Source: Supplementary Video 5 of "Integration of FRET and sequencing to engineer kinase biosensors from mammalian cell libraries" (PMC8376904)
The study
The authors sort and sequence libraries of FRET kinase biosensors in mammalian cells, choosing variants by substrate sequence, and then test chosen sensors for the kinases Fyn and ZAP70 in living cells.

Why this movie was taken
It tests ZAP70 sensors, without a fused kinase domain, in T cells. Top row: Jurkat human T cells. Bottom row: P116, a ZAP70-deficient Jurkat derivative. Columns: two library-selected variants (SREYACI, SREYYDM) and the parental sensor (WT, SREYVNV). Cells are filmed before and after CD3/CD28 antibody clusters are added to engage the T cell receptor; labels read "Before" or "Stimulation". Colour shows the ECFP/FRET emission ratio, from blue (0.18) to red (0.30); the sensor is designed so that phosphorylation by ZAP70 raises it. The printed clock runs from 00:00 to 00:38 "min"; whether this is hours:minutes or minutes:seconds is not stated. Scale bars 10 µm. The two WT panels look nearly identical in the first and last frames, so they may not show separate cells.

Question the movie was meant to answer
Does the ratio change after stimulation, and does this depend on the sensor variant and the cell line?

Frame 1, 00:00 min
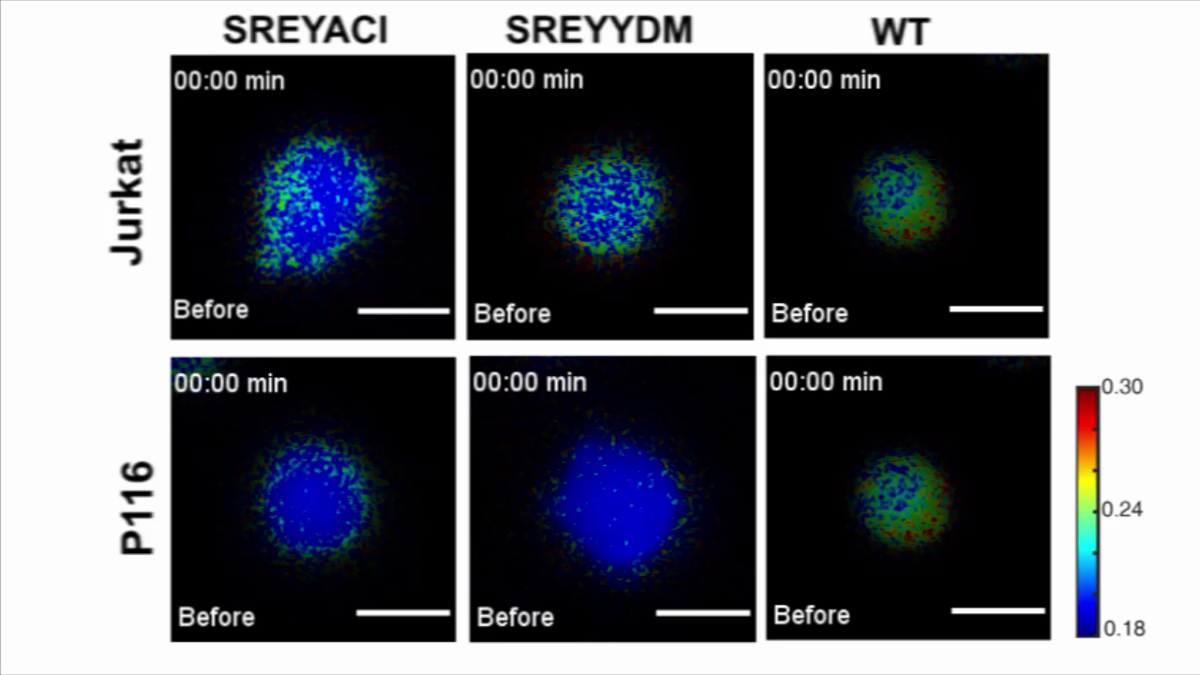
These T cells are at rest, with their receptors not yet deliberately engaged. In T cells generally, clustering the receptor lets Lck phosphorylate the CD3 and zeta tails; ZAP70 docks there through its tandem SH2 domains, is activated, and phosphorylates LAT and SLP-76 to pass the signal on. Each cell carries a sensor whose substrate tyrosine, once phosphorylated, should bind the sensor's own SH2 domain, changing its shape and reducing FRET, so the ECFP/FRET ratio rises. Adding CD3/CD28 antibody clusters will test whether that happens, and P116 cells, lacking ZAP70, test whether it needs this kinase.

Before stimulation, the two selected variants sit mostly near the bottom of the ratio scale, consistent with little net phosphorylation. P116 with SREYYDM is lowest and most uniform, while its Jurkat counterpart is mixed with intermediate values, perhaps from tonic ZAP70 activity, though one cell each cannot establish that. The speckle and high values at dim cell edges are probably ratio noise rather than local signalling. The WT sensor starts higher, possibly because other kinases phosphorylate it or its resting FRET differs. Because its two panels look nearly identical, they cannot be relied on to compare cell lines.

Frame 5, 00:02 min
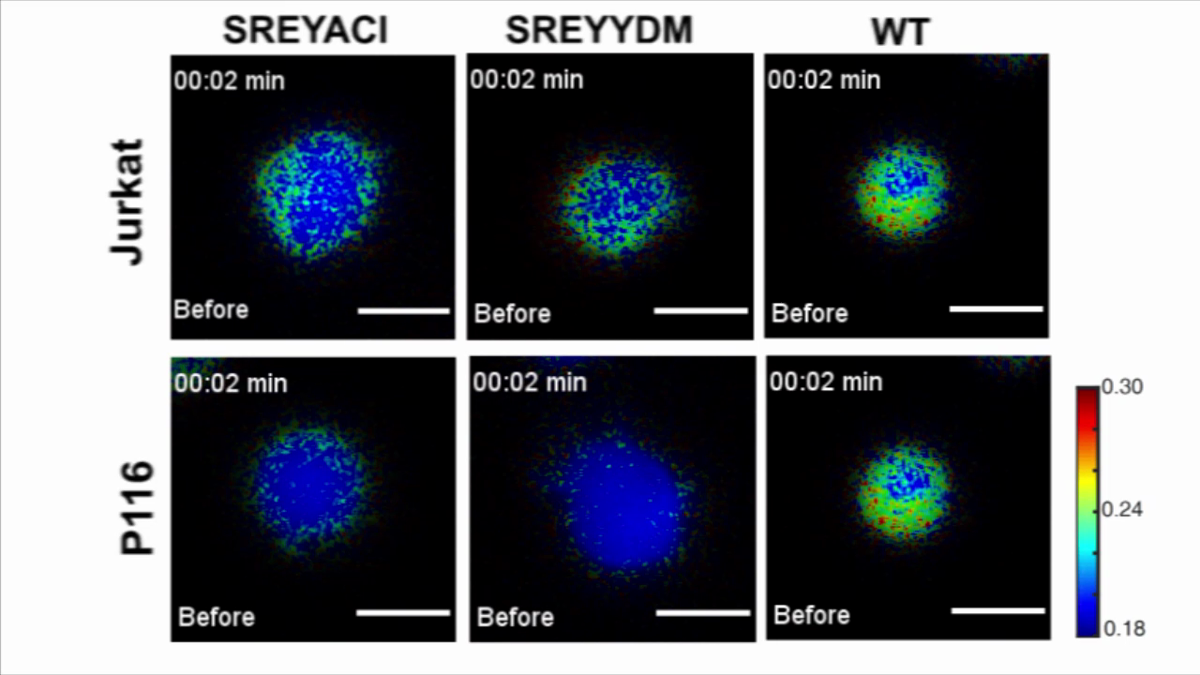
The resting T cells hold their sensors near baseline: every panel is still unstimulated, and neither selected variant shows a sustained ratio rise. That fits a steady balance in which phosphatases offset any basal kinase activity; in T cells generally, CD45 and other phosphatases help set that balance. The P116 cell with SREYYDM stays lowest and nearly uniform, while the two Jurkat cells with selected variants keep their mixed, speckled values.

The cells are nonetheless active. The Jurkat cell with SREYACI draws in its pointed corner and rounds up, and the P116 cell with SREYYDM changes outline, probably through ordinary actin remodelling, so shape change alone will not indicate receptor triggering.

The WT cell appears brighter, and the lower-ratio patch it already had at 00:00 is still there beside a higher-ratio side, but the pair has turned part of the way round the cell. Its average ratio is unchanged at about 0.23, so this is more likely cell rotation or a focus shift than kinase activation, and the patch may be the nucleus. Both WT panels change in the same way, strengthening the suspicion that they show one cell.

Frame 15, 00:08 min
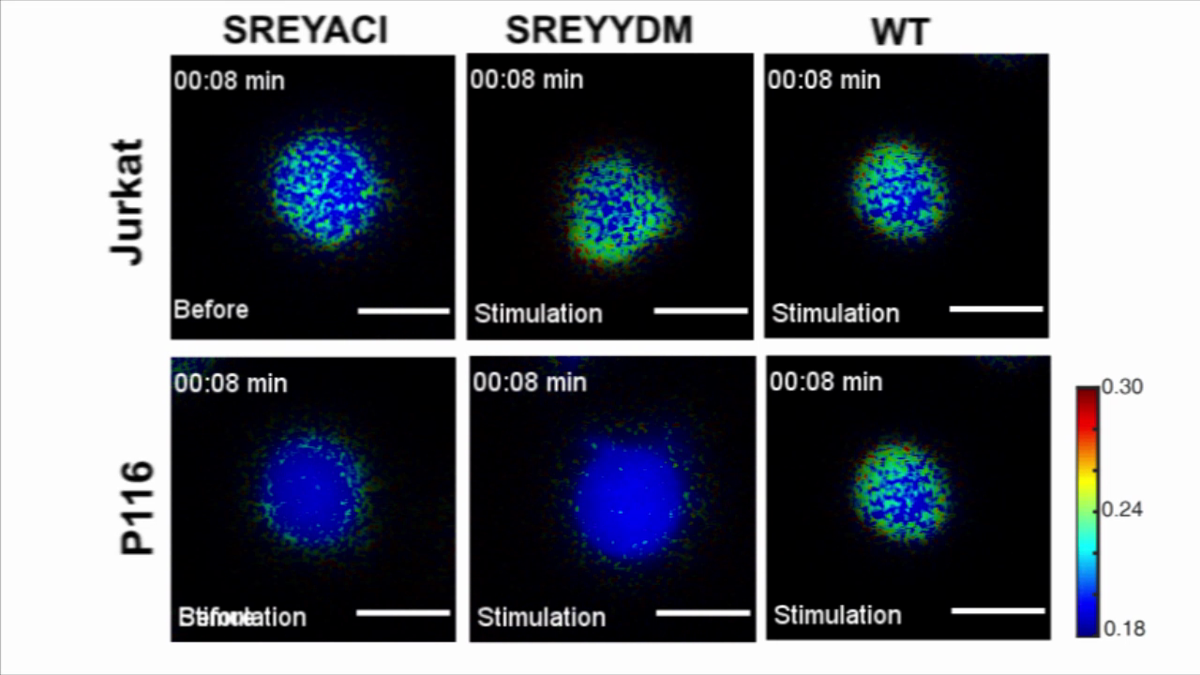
The T cell receptors are now being engaged in most panels, and the Jurkat cell with SREYYDM gives the first possible response: it bulges on one side, and the sensor in that bulge shifts to intermediate-to-high ratios while the rest stays mixed. A local rise would fit an antibody cluster touching that side, where ZAP70 would dock on phosphorylated receptor tails and phosphorylate nearby sensor. The clusters are not visible, though, and this is one time point coinciding with a shape change, so it needs to persist or spread.

The ZAP70-deficient P116 cell with SREYYDM stays uniformly low under the same label, as expected if the kinase is required. WT shows no rise; its earlier high-ratio region had already faded before stimulation, so that was a passing fluctuation.

The Jurkat cell with SREYACI is still unstimulated. Its P116 counterpart, whose label is ambiguous, extended and withdrew a low-ratio protrusion, probably through actin remodelling, showing that protrusion alone need not raise the ratio.

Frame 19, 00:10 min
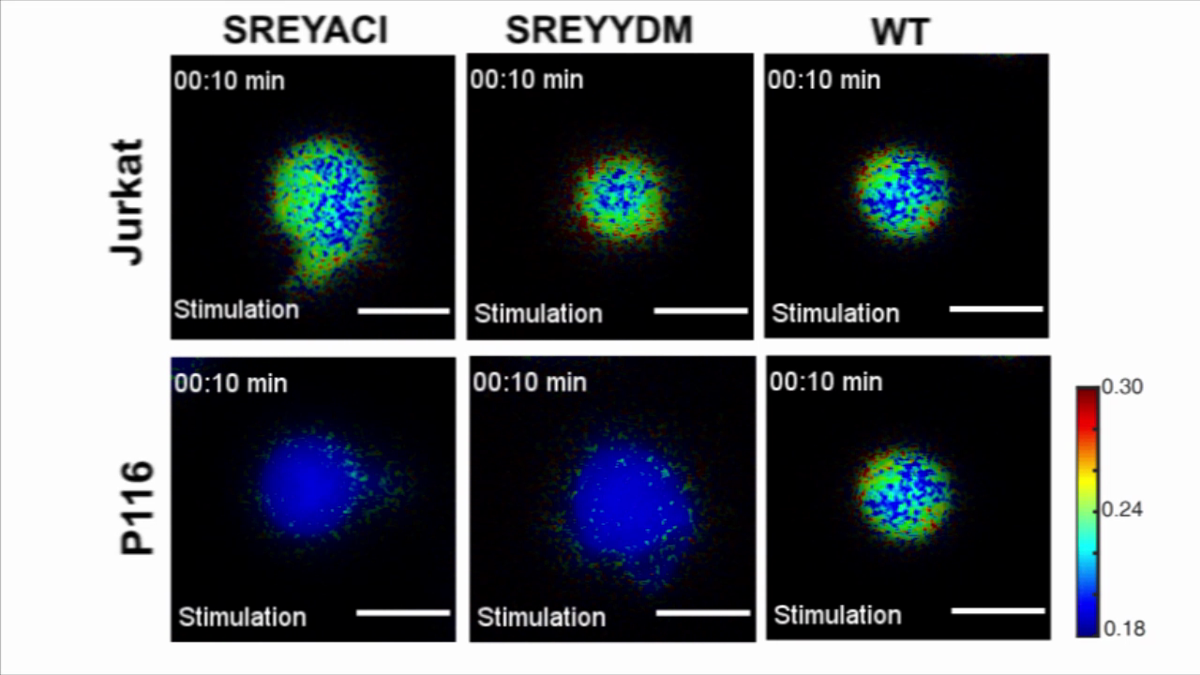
ZAP70 signalling now appears to be switching on in both Jurkat cells carrying the selected sensors. The SREYACI cell, stimulated only since the last time point, shifts from mostly low to intermediate-high ratios along one side and into a newly extended protrusion, as phosphorylated sensor would. That side was already slightly the higher one at rest, so the uneven rise may follow the cell's existing layout, with the nucleus lying off-centre, rather than contact with an antibody cluster; no cluster is visible.

In the SREYYDM cell, the bulge has withdrawn and the cell is rounder and smaller in outline, yet the higher ratio persists and now rings most of the cell, strengthening the earlier reading of a response. Its lower centre is perhaps the nucleus, away from receptor-proximal kinase; the highest values at the dim rim are still suspect as noise.

Both ZAP70-deficient P116 counterparts change shape too, one extending sideways, but their bodies stay low, so remodelling alone does not explain the Jurkat rise. WT rises slightly at one edge, within its earlier fluctuations.

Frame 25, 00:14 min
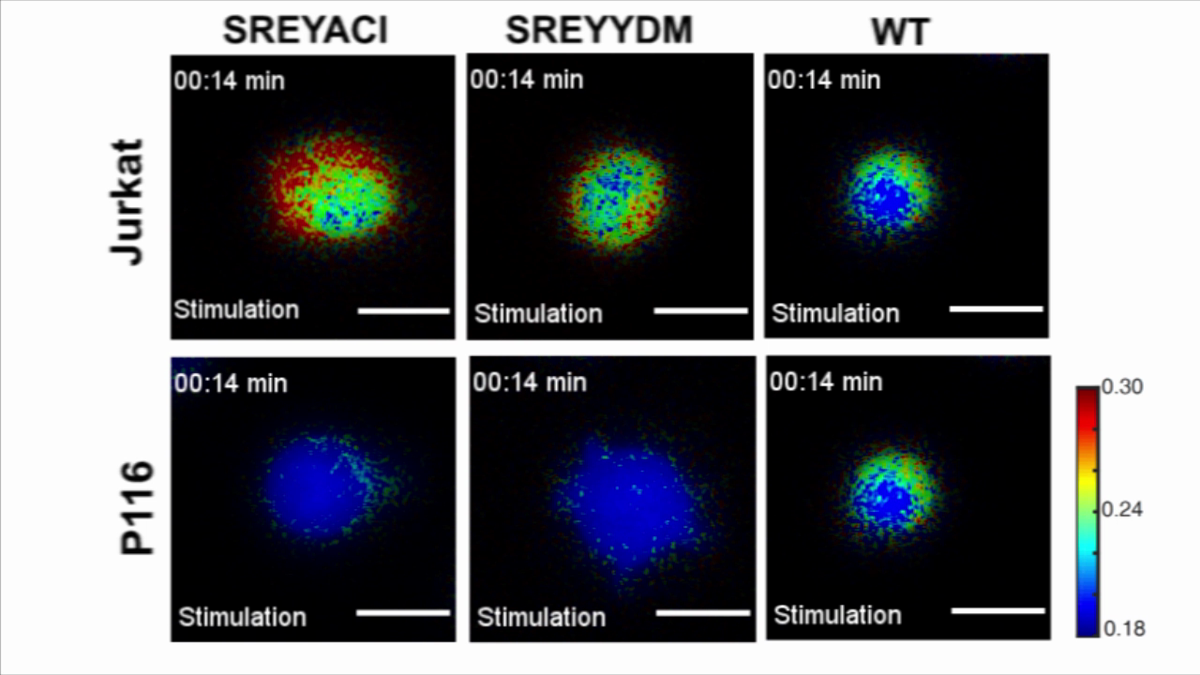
ZAP70 signalling strengthens sharply in both Jurkat cells with selected sensors. In the SREYACI cell the protrusion withdraws by 00:12 while the opposite side of the body climbs to the top of the ratio scale; by 00:14 the high ratio reaches further around the cell, the remaining low region shifts to intermediate values, and the cell average reaches about 0.26, up from about 0.21 at rest. This fits phosphorylation outpacing phosphatases.

The lower-ratio area stays compact and off-centre, so it may be the nucleus, with most active kinase in the cytoplasm beside it. The highest ratios have moved to a different side from the first rise, which also argues against one fixed antibody contact as the source.

The Jurkat cell with SREYYDM climbs almost as high on average by 00:12, about 0.25, as it elongates; it then rounds up and levels off at 00:14, keeping a raised periphery that is stronger along one side, while SREYACI still rises. Both P116 cells with selected variants remain low despite changing outline, with only intermediate speckle at dim edges, supporting ZAP70 dependence. WT falls overall, so its slight edge rise was not a sustained response.

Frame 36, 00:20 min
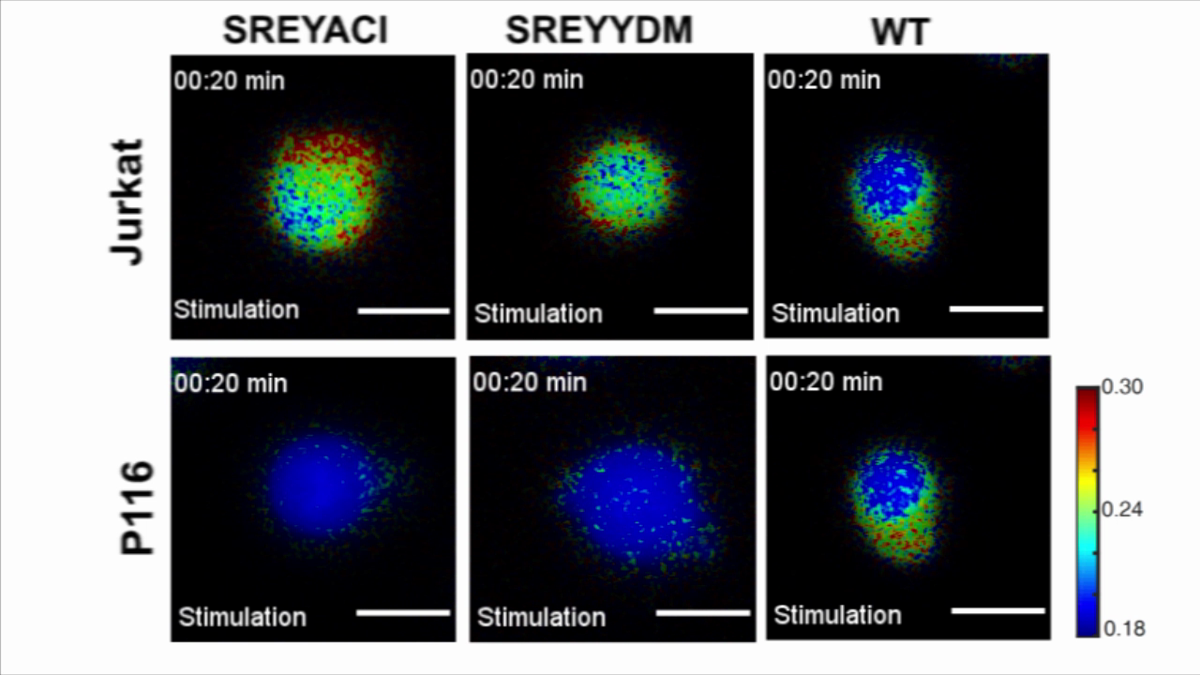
ZAP70 signalling in the Jurkat cell with SREYACI passes its peak and settles to a raised level, as if phosphatases are catching up with the kinase. The cell bulges at 00:16 with high ratios along that side, then rounds up. By 00:20 the highest values occupy a smaller arc, part of the opposite side has fallen, and the cell average has eased from about 0.26 to 0.245, still well above rest. Because the low area has also shifted within the cell, rotation or nuclear movement could contribute. The Jurkat cell with SREYYDM dips in one half at 00:18 and recovers to mostly intermediate values, averaging slightly below its 00:12 level, so its response persists but eases.

The WT cell extends a lobe at 00:16, partly withdraws it, then extends it again; the lobe carries higher ratios beside a round, low, perhaps nuclear area about 7 µm across. The contrast is stronger than before the stimulus, but the cell's average is not raised, about 0.22 against 0.23 at rest, because the low area is lower. It may therefore be cytoplasm drawn clear of the nucleus rather than new ZAP70 activity, and such asymmetry alone is weak evidence of triggering. Both P116 cells with selected variants stay low throughout, even as the SREYYDM cell reshapes.

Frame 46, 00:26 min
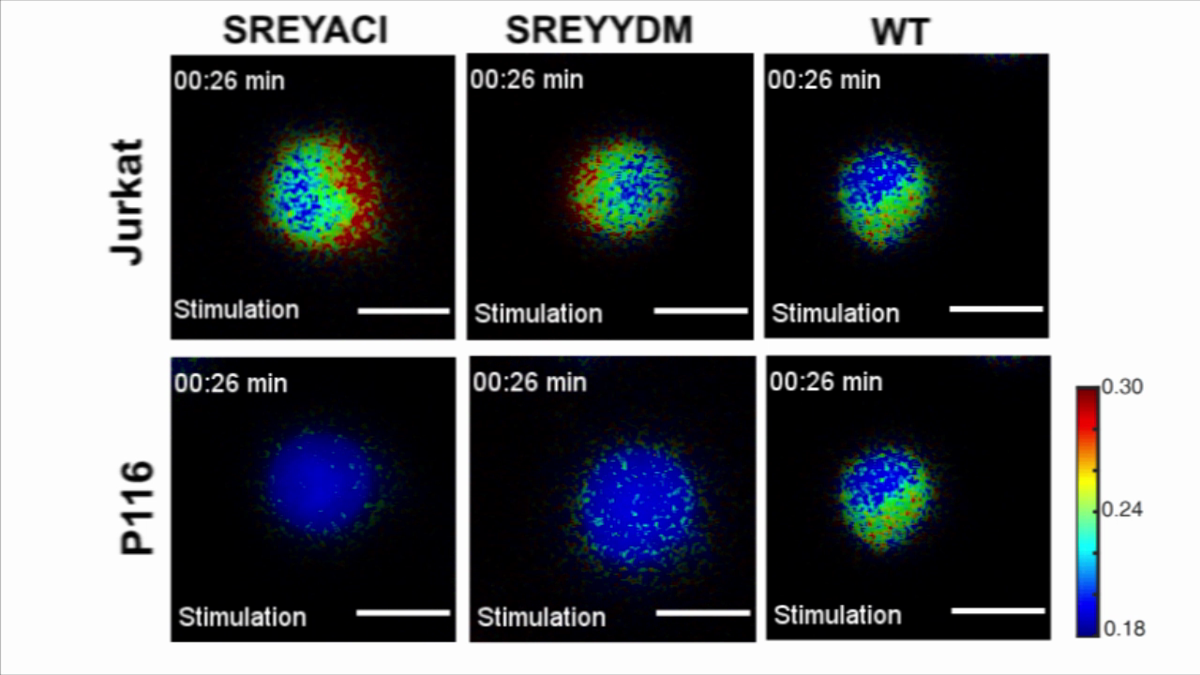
ZAP70 signalling is being sustained in both Jurkat cells with selected sensors, below their earlier peaks. In the SREYACI cell, the high-ratio crescent travels around the periphery from 00:22, then broadens along one side by 00:26, yet the cell average stays near 0.24, so the signal is holding a plateau rather than growing. The low area moves around the cell with it, staying roughly opposite, which suggests the cell or its nucleus is turning rather than new receptor sites firing. The SREYYDM cell's raised side also shifts around the cell, while its low region appears as a central band at 00:22 and then opposite that side by 00:26.

If the sensor is soluble, diffusion should even out a gradient within one compartment: another cytosolic kinase sensor moved at about 1 µm²/s (PMC2517613), enough to mix half a cell this size within tens of seconds. Such lasting asymmetry therefore fits phosphorylated sensor in cytoplasm beside a less affected nucleus, separated by slow nuclear exchange.

WT keeps a similar asymmetry, but its higher-ratio side weakens as the lobe withdraws. Both P116 cells with selected variants stay low; the SREYYDM cell gains intermediate speckle at 00:24 that subsides only partly as it rounds up, without forming a raised region.

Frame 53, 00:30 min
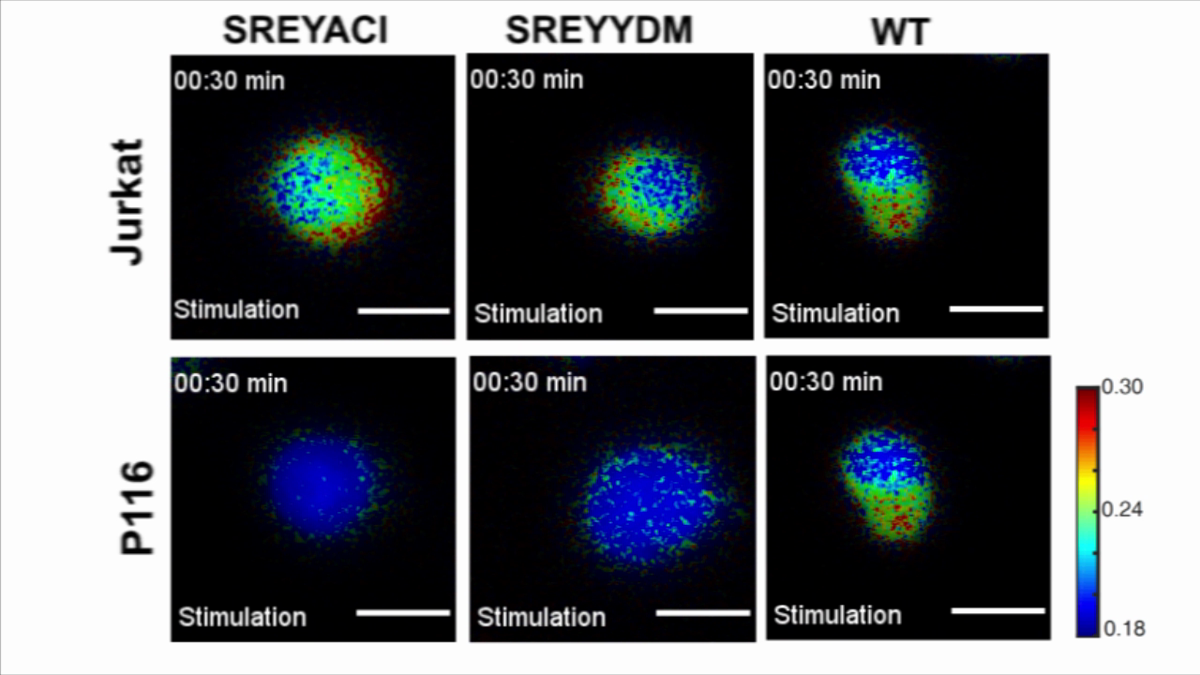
ZAP70 signalling remains on in the Jurkat cell with SREYACI but looks more even: its high-ratio crescent thins from 00:28 while much of the neighbouring body holds intermediate values. Phosphorylated sensor spreading through the cytoplasm, or cytoplasm shifting over the nucleus, could explain this; partial dephosphorylation at the crescent is also possible. The Jurkat cell with SREYYDM drifts sideways and keeps the same raised side, with fewer high values by 00:30, so its response is weakening slightly or fluctuating.

The WT cell pushes its lobe back out, and the lobe's ratio climbs by 00:30 beside a sharply bounded, round, low region. That boundary strengthens the nuclear reading. The rise may be cytoplasm gathering in the lobe, clear of the nucleus, though some phosphorylation cannot be excluded. Both WT panels again match.

Both P116 cells with selected variants stay low; the SREYYDM cell broadens without a response, still consistent with ZAP70 dependence.

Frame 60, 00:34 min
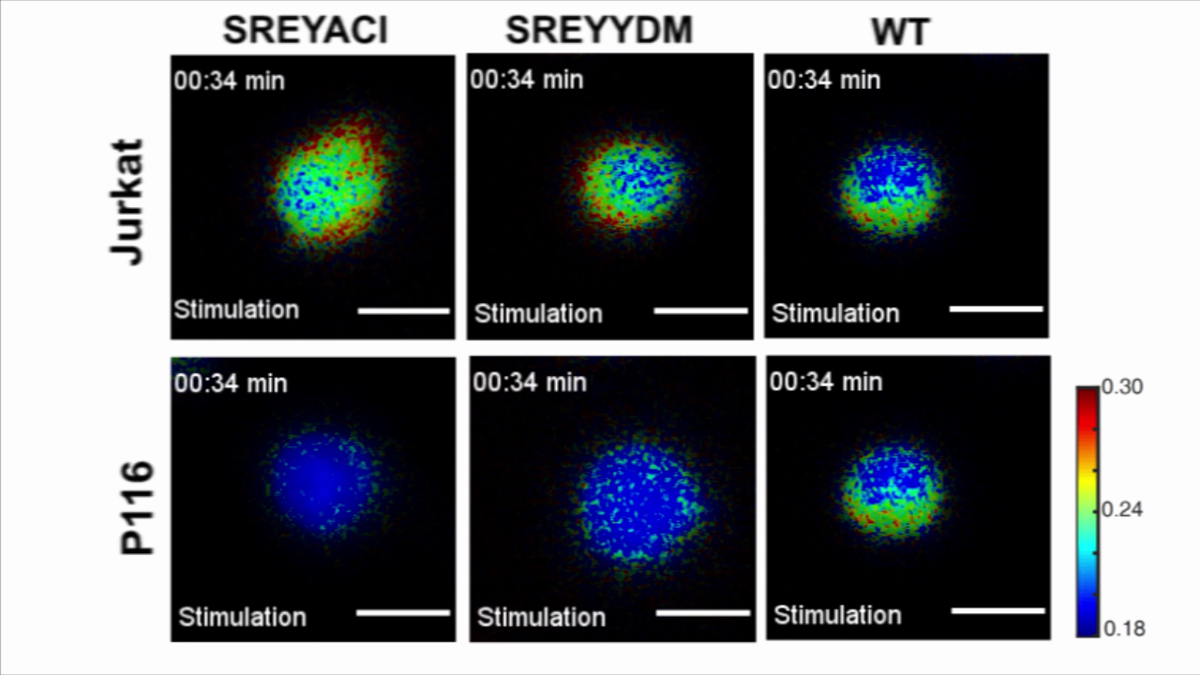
ZAP70 signalling is being maintained in both Jurkat cells with selected sensors, more firmly with SREYACI. That cell stretches to one side by 00:32, its highest ratios lying in that extension and along the adjoining edge, while its low area breaks up into mostly intermediate values. Phosphorylated sensor may be slowly entering the nucleus, or cytoplasm may now overlie it; either would make the response look more cell-wide. The SREYYDM cell's raised side regains some high values by 00:34, but its average, about 0.23, remains below the 0.25 reached at 00:12, so a slow partial decline underlies the fluctuations. Phosphatases may be gaining ground, though bleaching or a focus change could contribute.

The WT cell withdraws its lobe by 00:32 and rounds up, and the lobe's high ratios give way to a crescent of mostly intermediate values beside the low region. The cell's average does not fall as the lobe disappears, which favours cytoplasm being rearranged around the nucleus over a burst of phosphorylation that then ends.

Both P116 cells with selected variants stay low. The SREYYDM cell contracts and its scattered speckle keeps building slowly, with no coherent raised region. This could be noise or a small ratio change emerging from the bottom of the scale; it is far smaller than the Jurkat responses, so ZAP70 dependence remains the best reading.

